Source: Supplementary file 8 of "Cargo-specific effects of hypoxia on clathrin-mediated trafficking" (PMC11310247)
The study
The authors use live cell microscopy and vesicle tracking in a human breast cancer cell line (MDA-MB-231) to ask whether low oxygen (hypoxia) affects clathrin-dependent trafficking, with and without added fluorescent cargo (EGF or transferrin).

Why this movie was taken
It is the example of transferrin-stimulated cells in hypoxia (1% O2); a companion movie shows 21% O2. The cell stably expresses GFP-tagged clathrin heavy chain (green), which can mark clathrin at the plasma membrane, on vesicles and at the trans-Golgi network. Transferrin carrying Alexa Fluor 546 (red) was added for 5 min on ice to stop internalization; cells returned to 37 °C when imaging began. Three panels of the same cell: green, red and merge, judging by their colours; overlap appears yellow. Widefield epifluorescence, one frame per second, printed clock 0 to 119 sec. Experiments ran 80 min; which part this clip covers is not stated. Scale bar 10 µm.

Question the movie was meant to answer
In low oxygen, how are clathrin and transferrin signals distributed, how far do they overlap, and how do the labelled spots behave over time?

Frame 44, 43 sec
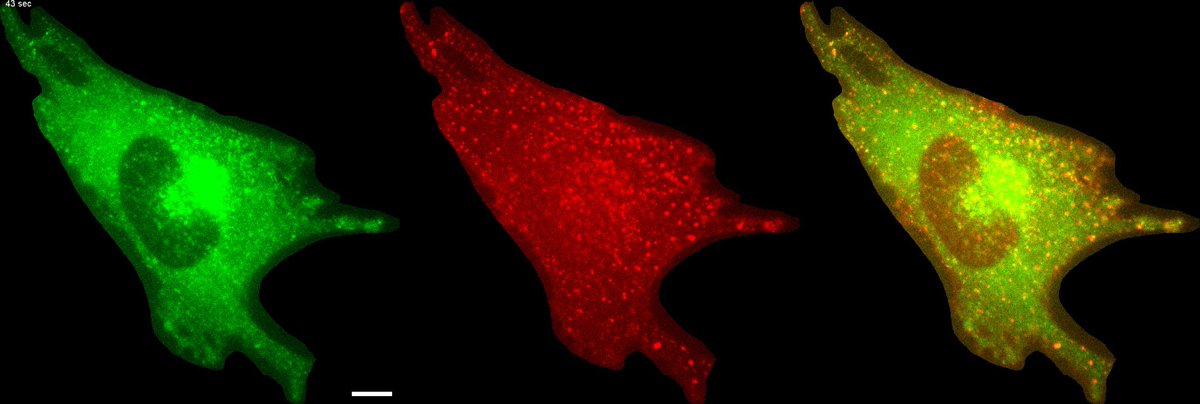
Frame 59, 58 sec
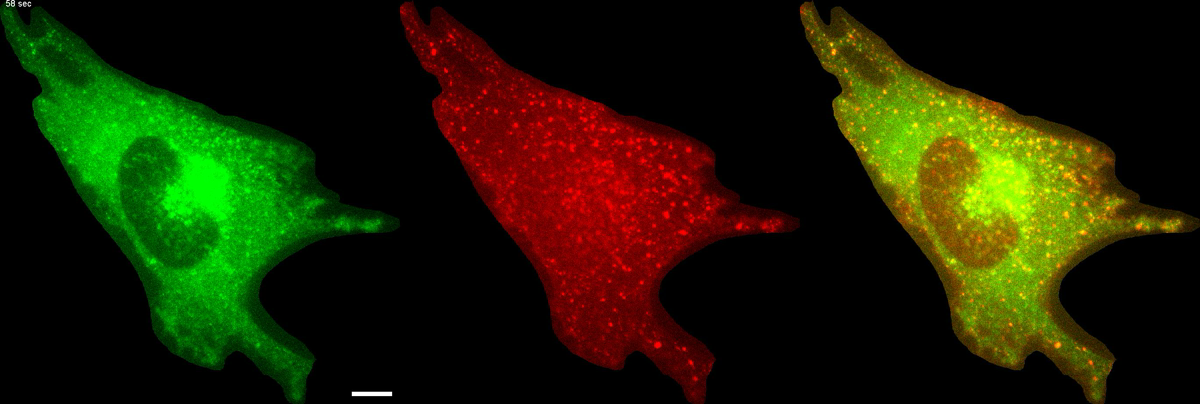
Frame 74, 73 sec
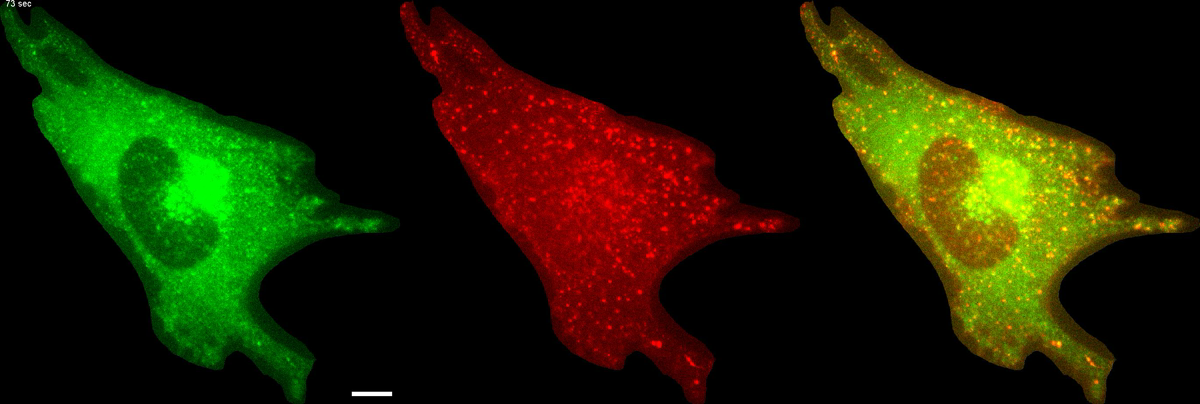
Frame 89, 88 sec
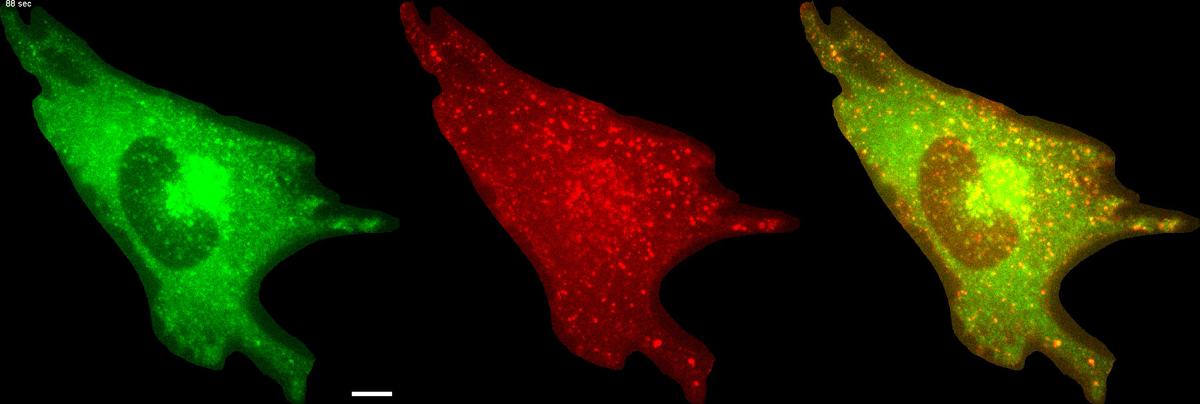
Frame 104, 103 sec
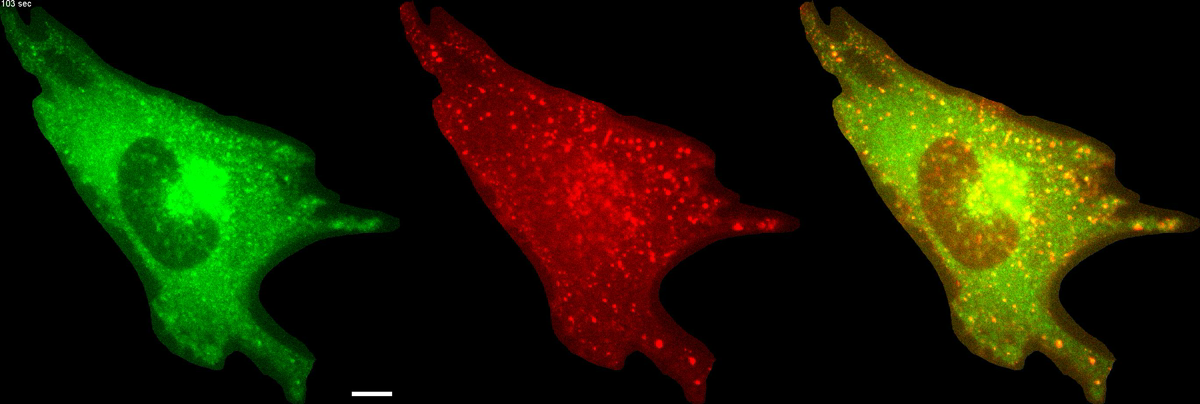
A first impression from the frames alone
Transferrin slowly gathers beside the probable TGN. The transferrin panel starts without a juxtanuclear cluster and ends with a mottled bright zone over the clathrin mass. The earlier notes measured a rise of about 14% relative to other cytoplasm, about 9% when similar focus states are compared. The likely reading is cargo arriving in recycling endosomes, so inward traffic continues at 1% O2. Alternatives are deeper focus, faster peripheral loss of signal, or vertical movement of endosomes. If real, the clip catches the start of filling, a useful time stamp because the time since warming is not given.

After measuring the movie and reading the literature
Transferrin endosomes gather beside the nucleus in hypoxia
In one low-oxygen cell, transferrin signal builds up beside the nucleus over about 90 seconds while 8 to 10 transferrin spots travel in and none is seen leaving, a step already well known in cells at normal oxygen.

After binding on ice and warming, transferrin should enter through clathrin pits, collect in peripheral early endosomes, then move to recycling endosomes beside the nucleus. This clip of one cell in 1% oxygen appears to catch that last step.

Some tests could not be run. There are no markers, z-stacks or stated warming times, and one cell per condition. Motor, compartment and oxygen effect are therefore untested. Net spot entry, seen here, was found in 0 of 3 companion movies, and an early short-step tracker missed it here too.

The observation itself holds. Over the core of the bright clathrin mass in the nuclear notch, transferrin rises 6.8% in absolute display value while whole-cell red falls 4.2%. Relative to surrounding cytoplasm the mass gains about 12%. None of 10 non-overlapping tiles or 853 disks elsewhere rises as much, including when the comparison stops at frame 90, although there only narrowly; a shorter mid-movie window is not unique.

Focus was the main worry, because the movie contains real focus steps. They serve as a built-in control: they changed spot sharpness strongly but regional brightness by at most about 1.6%, and the trend survives regression on focus scores. A focus contribution to the last 20 frames remains possible.

Arrival is seen directly. Kymographs show bright transferrin spots running roughly 10 µm inward, and a patch forms at the mass edge near two of them. A motion-predicting tracker counts ten entering and none leaving, stable over nine settings; without two weak tracks it is eight and none. These spots carry between a quarter and three quarters of the gain. The rest is unresolved smooth signal. Green loss in the surrounding annulus matches red loss there, so that annulus is poor evidence for cargo leaving.

In other movies, the mass brightens clearly against its surroundings in both EGF cells, at 21% and 1% oxygen, and weakly in the normoxic transferrin cell, which starts with a cluster. The clip therefore gives no oxygen effect and no firm time stamp.

The authors do not report or plot this; their transferrin data are track number, displacement, turning asymmetry and length. The biology is established: juxtanuclear transferrin within 10-15 minutes and dynein-driven long inward endosome moves. Verdict: a real build-up, probably endosome arrival, and ordinary.

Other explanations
1. Focus drift as main cause, 10%. For: focus does shift; nuclear-spot contrast falls again after about frame 100, when the rise is steepest. Against: both focus steps changed regional brightness by about 1.6% or less; the rise is present and highest in the cell by frame 90; the early, different plane shows no mottled cluster. Part of the frame 100-120 rise may still be focus.
2. Faster peripheral loss or bleaching only, <3%. Against: absolute brightening.
3. Cell shape or thickness change, 5% as main cause. For: green falls in the 15-30 px annulus as much as red (-6.6%, -6.7%) and rises 7-8% further out, so cytoplasm redistributes and the annulus loss is not clean evidence of cargo leaving. Against: green falls over the unsaturated mass pixels while red rises; 61% of core green is clipped.
4. Vertical movement of endosomes into the plane: possible minor contributor, not testable without z-stacks. Lateral entry is seen directly.
5. Transferrin entering the TGN itself: not testable in widefield with a saturated mass; fine-scale red/green correlation in unsaturated pixels stays flat at about 0.45.

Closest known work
Nearest: PMC10181827 (opened at passages): Texas Red-transferrin moves from early endosomes to a pericentriolar juxtanuclear region within 10 min at 37 °C in mouse fibroblasts; kazrin loss delays it and impairs retrograde endosome motility. Same: cargo, place, inward route. Differs: fixed time points for transferrin, no hypoxia, other cell type.
PMC2826298 (opened at passages): Alexa546-transferrin juxtanuclear in HeLa at 15 min. Same: dye, place. Differs: continuous uptake, not filmed filling, no hypoxia.
PMC3167862 (opened at passages): dynein drives 85-98% of long inward early-endosome moves. Same: inward runs. Differs: GFP-Rab5, 28 frames/s, no hypoxia.
PMC2533098 (opened at passages): myosin-Vb tethers peripheral transferrin endosomes, retarding perinuclear transport. Differs: perturbation study.
Left as new: only that one MDA-MB-231 cell at 1% O2 is filmed doing it. The searches returned no such film at 1% O2. The hypoxia recycling study cited as ref 39 in the source was not opened.

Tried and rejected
First nearest-neighbour tracker (3 px maximum step): weak inward bias, 1 entry versus 2 exits. Kymographs then showed longer, faster runs, so the tracker was rebuilt with velocity prediction and gap closing; this was a change made after seeing the result, so it was checked over 9 settings and on the reversed movie. Of the ten entries, only four had ended by frame 86, so entry before the late focus change is 4 versus 0, not significant alone. Focus-matched pairs: none. Pixel correlation of the channels in unsaturated mass pixels rises 0.33→0.54, but high-pass correlation is flat (0.46→0.45), so no growing fine overlap is claimed. Overlapping disks are not independent, so non-overlapping tiles were added. Cell-total bleach correction also counts real loss and may overstate the gain.

